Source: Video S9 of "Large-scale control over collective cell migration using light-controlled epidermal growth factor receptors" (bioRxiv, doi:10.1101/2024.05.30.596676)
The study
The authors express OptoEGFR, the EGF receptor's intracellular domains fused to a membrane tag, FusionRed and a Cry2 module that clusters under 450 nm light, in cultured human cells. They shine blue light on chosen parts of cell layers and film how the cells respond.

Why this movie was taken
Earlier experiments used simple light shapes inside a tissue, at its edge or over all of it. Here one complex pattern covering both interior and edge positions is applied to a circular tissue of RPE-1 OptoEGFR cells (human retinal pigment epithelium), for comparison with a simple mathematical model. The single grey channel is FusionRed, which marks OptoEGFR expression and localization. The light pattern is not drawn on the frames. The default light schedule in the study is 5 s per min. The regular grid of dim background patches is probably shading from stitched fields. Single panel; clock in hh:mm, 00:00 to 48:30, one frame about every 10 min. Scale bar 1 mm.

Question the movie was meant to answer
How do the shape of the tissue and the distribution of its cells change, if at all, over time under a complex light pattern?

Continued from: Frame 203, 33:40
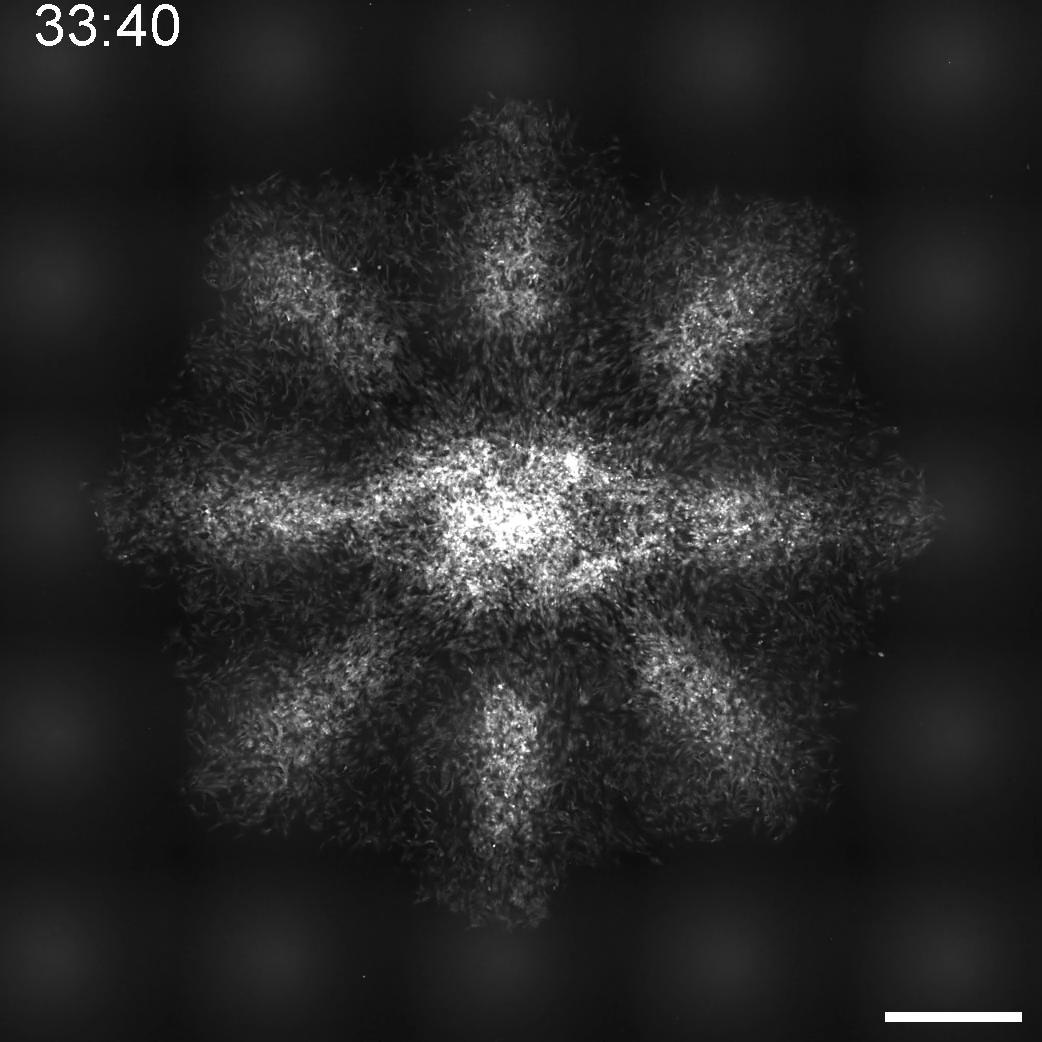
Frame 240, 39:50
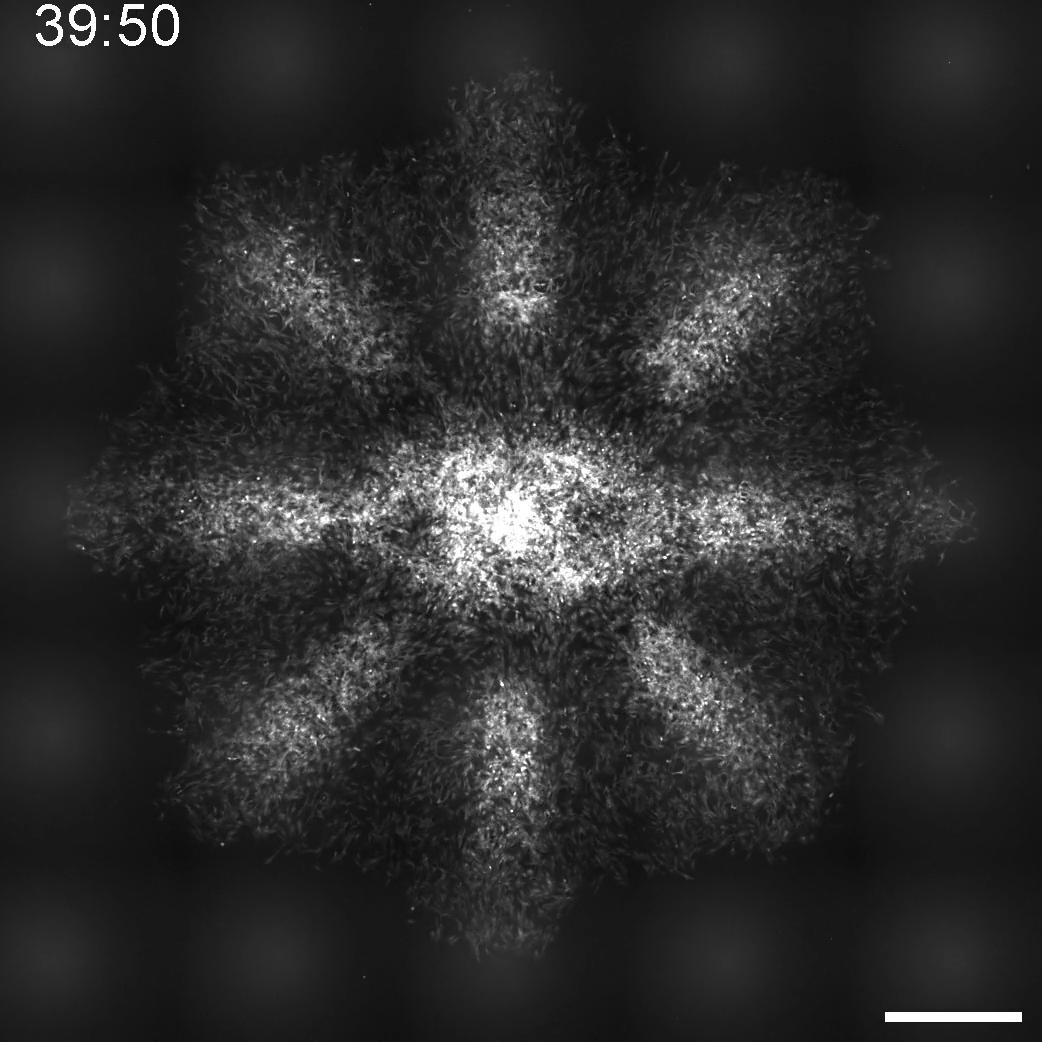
The central cells are crowding into a broader, rounder mass, while the edge keeps moving away from it. The streaks along the ring's upper left and lower right loosen and the ring thickens and brightens. The pockets beside the core persist with about the same area and contrast, so crowding does not close them; a clump re-forms at the lower right by the end. In the study's test of a single 0.5 mm-radius lit disc (Video S4), cells first form a rim and then fill its middle by about 36 hours. Pockets that stay open here at 39:50 are therefore probably dark, not lit areas still waiting to fill. Higher receptor levels could add to the core's FusionRed.

In the upper spoke, cells gather at the inner end. Those between ring and spoke drift toward it at about 7-13 µm/h and nearly stop there, so arrivals probably pile up. Beyond it the dense bar keeps straight flanks and its outer end stays in place while the sparse tip advances. That strengthens the idea that the lit strip ends there.

The lobes advance about 30-45 µm/h, and the margin between them about 24 µm/h, widening the tissue to roughly 6.6-6.7 mm. The sparse tips thus still outrun their neighbours, which basal migration alone would not produce unless cells are also pushed or guided along the spoke.

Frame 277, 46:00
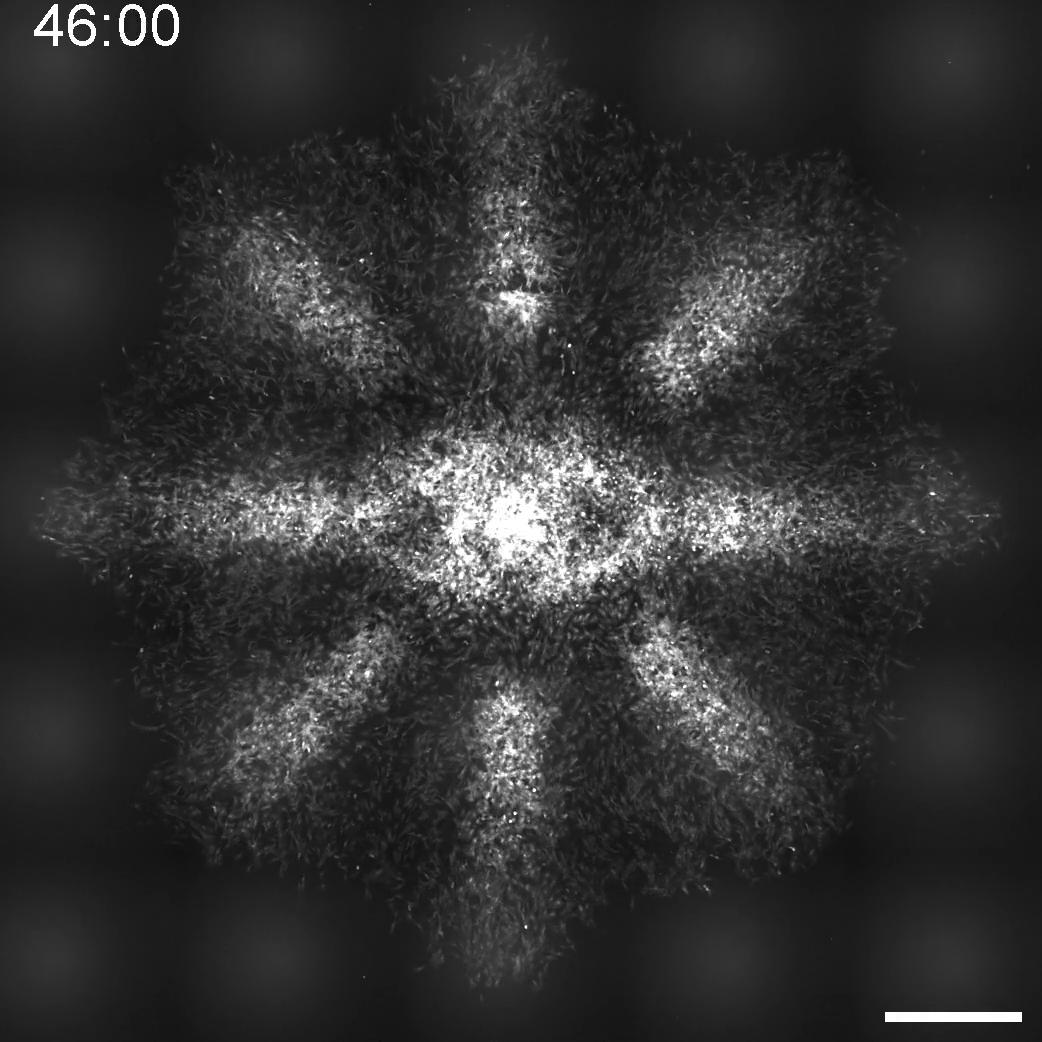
The cells keep the pattern while the tissue grows around it: dense compartments stay in place as the free edge advances about 28-40 µm/h at the lobes and about 25 between them, taking the width to roughly 7.1 mm. Cells in the dense spokes creep outward at only 4-8 µm/h and those in the tips at about 12, so the flow that built the spokes has largely died down. Retention in lit strips with slow leakage into the tips remains the likeliest combination.

In the centre, the right pocket persists as a sparse gap beside the core and becomes a little clearer, so crowding has not closed it. The lower right clump draws out into a streak along the ring.

In the upper spoke, cells condense into a compact clump at the inner end, beside a small dark gap that persists from about 40:00. The clump stays exactly where it is. Cells on its ring side still drift toward it at about 8-9 µm/h and those beyond the gap move away outward, so the clump sits where arrivals stop and the gap where the stream parts. A fixed light pattern alone would not predict this, as the lower spoke shows no such clump. Cells may be jamming, pulling together or piling up there, perhaps after local detachment, though higher receptor levels could also brighten the clump.

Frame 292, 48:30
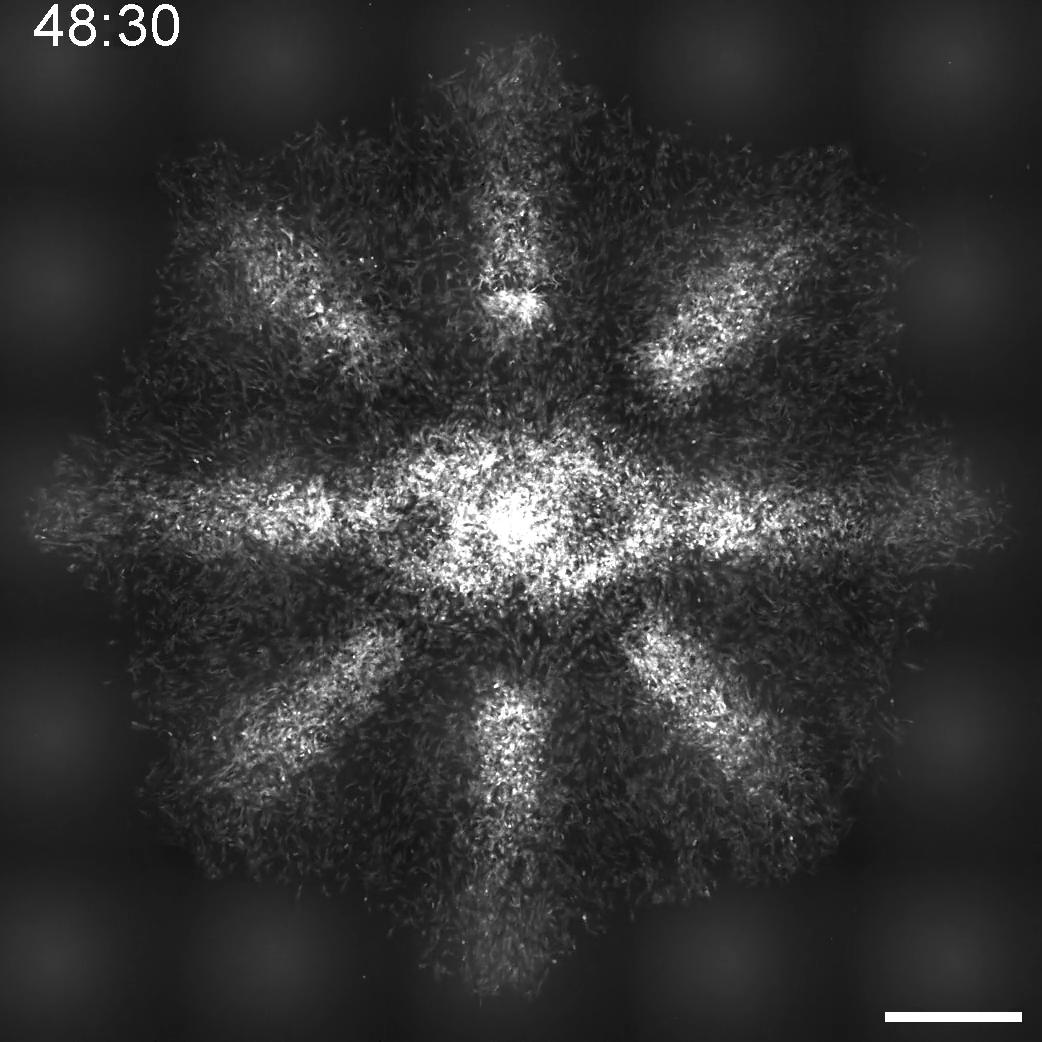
The tissue ends in a nearly steady pattern: core, ring and spokes stay put while the edge keeps migrating. The left, right and lower lobes advance roughly 25-30 µm/h and the upper one less, for a final width of about 7.2 mm.

In the centre, the ring's upper right clump disperses and the streak at its lower right becomes more distinct around 47:00, then softens, so these local densities come and go around a stable layout. Both pockets stay sparse. Between the core and the lower spoke, cells fan out in line with the spoke and drift outward by only a few µm/h, so they still feed it, but slowly. The upper spoke's clump and the gap beside it persist, still unexplained by light alone.

Over 48 hours, a round disc has become an eight-pointed sheet of roughly four times the area, with cells held in compartments that probably match the light. In the study's dark controls, a free disc also spreads, at about 29 µm/h over 24 hours (Video S5), while an unlit sheet forms no such compartments (Video S4). The general spreading is therefore probably basal, whereas the spokes, ring and faster lobes are probably light-driven. Division probably helped to populate the sheet.

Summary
OptoEGFR lets blue light replace ligand: Cry2 clustering brings receptor kinase domains together, so RPE-1 cells should signal only where lit. At 00:00 the cells form a compact disc about 3.3 mm wide. By 06:20 the free edge advances all round at roughly 30-50 µm/h while cells gather into dense zones. By 12:30 they occupy a core, a lens-shaped ring and eight peripheral zones, with sparse pockets beside the core. Two opposed flows build this: cells above and below the ring creep inward at about 6 µm/h, while farther out cells stream outward along the spokes at 25-40 µm/h and slip in from their flanks. By 14:50 the margin bulges into eight lobes. Inward drift ends by about 20:00 and streaming in the spokes fades to about 5 µm/h by the end, so later changes are mostly denser packing within a fixed layout; the pockets stay open throughout. From about 27:20 sparse tips advance beyond the dense spokes, several of which narrow by 33:40. By 48:30 the tissue is about 7.2 mm wide, roughly four times its starting area, and spreading more slowly. Light probably biases crawling across its boundaries; division probably adds cells.

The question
The movie answers it clearly for what changes and partly for why. Shape changes from a round disc (00:00) to a shallowly lobed sheet (14:50), then a much wider eight-pointed one (27:30, 48:30). Cell distribution changes from fairly even with a denser centre to a persistent core, ring and spokes separated by sparser tissue, emerging by 06:20 and distinct by 14:50. After that the contrast between ring and pockets hardly changes, while the spokes grow denser to the end. Interior cells therefore re-sort without open space, while edge cells also remodel the outline. Attributing this to light remains an inference, because the pattern is not drawn and FusionRed mixes cell density with receptor level. The study's controls support it: an unlit sheet forms no such pattern (Video S4), whereas an unlit disc still spreads at about 29 µm/h (Video S5), close to the margin between the lobes here. Agreement with the model cannot be judged here.

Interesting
1. The dense parts of all eight spokes end at a similar distance from the centre, about 2.0-2.4 mm, while sparse tips move on, clearly in the upper and lower ones from 27:20. Lit strips may end there. Yet for much of the later movie these tips still advance faster than the margin between lobes (about 30-40 against 25 µm/h), so basal migration alone may not carry them; push from behind or guidance by aligned neighbours could. The separation is certain, the cause moderately so. Overlaying the light mask, lengthening the strips and switching off the light late would test it.

2. Total FusionRed rises about 3.4-fold while the area roughly quadruples, and the core keeps brightening after inward drift has stopped, so redistribution alone cannot account for the signal. It also about doubles in 24 hours in the study's unlit disc (Video S5), so division or receptor accumulation independent of light is likely. Confidence is moderate. Nuclear counts, EdU labelling with and without a division blocker, and a light-independent membrane marker would separate these.

3. Cells at the upper spoke's inner end form a stationary compact clump beside a dark gap that persists from about 40:00, with no match in the lower spoke. Cells arriving from the ring side stop at the clump while those beyond the gap keep moving outward, so jamming of arrivals and parting of the sheet may act together; contraction or local detachment could start it. The asymmetry is clear, the mechanism a guess. Higher-magnification imaging, traction microscopy and myosin inhibition, repeated across tissues, would test it.

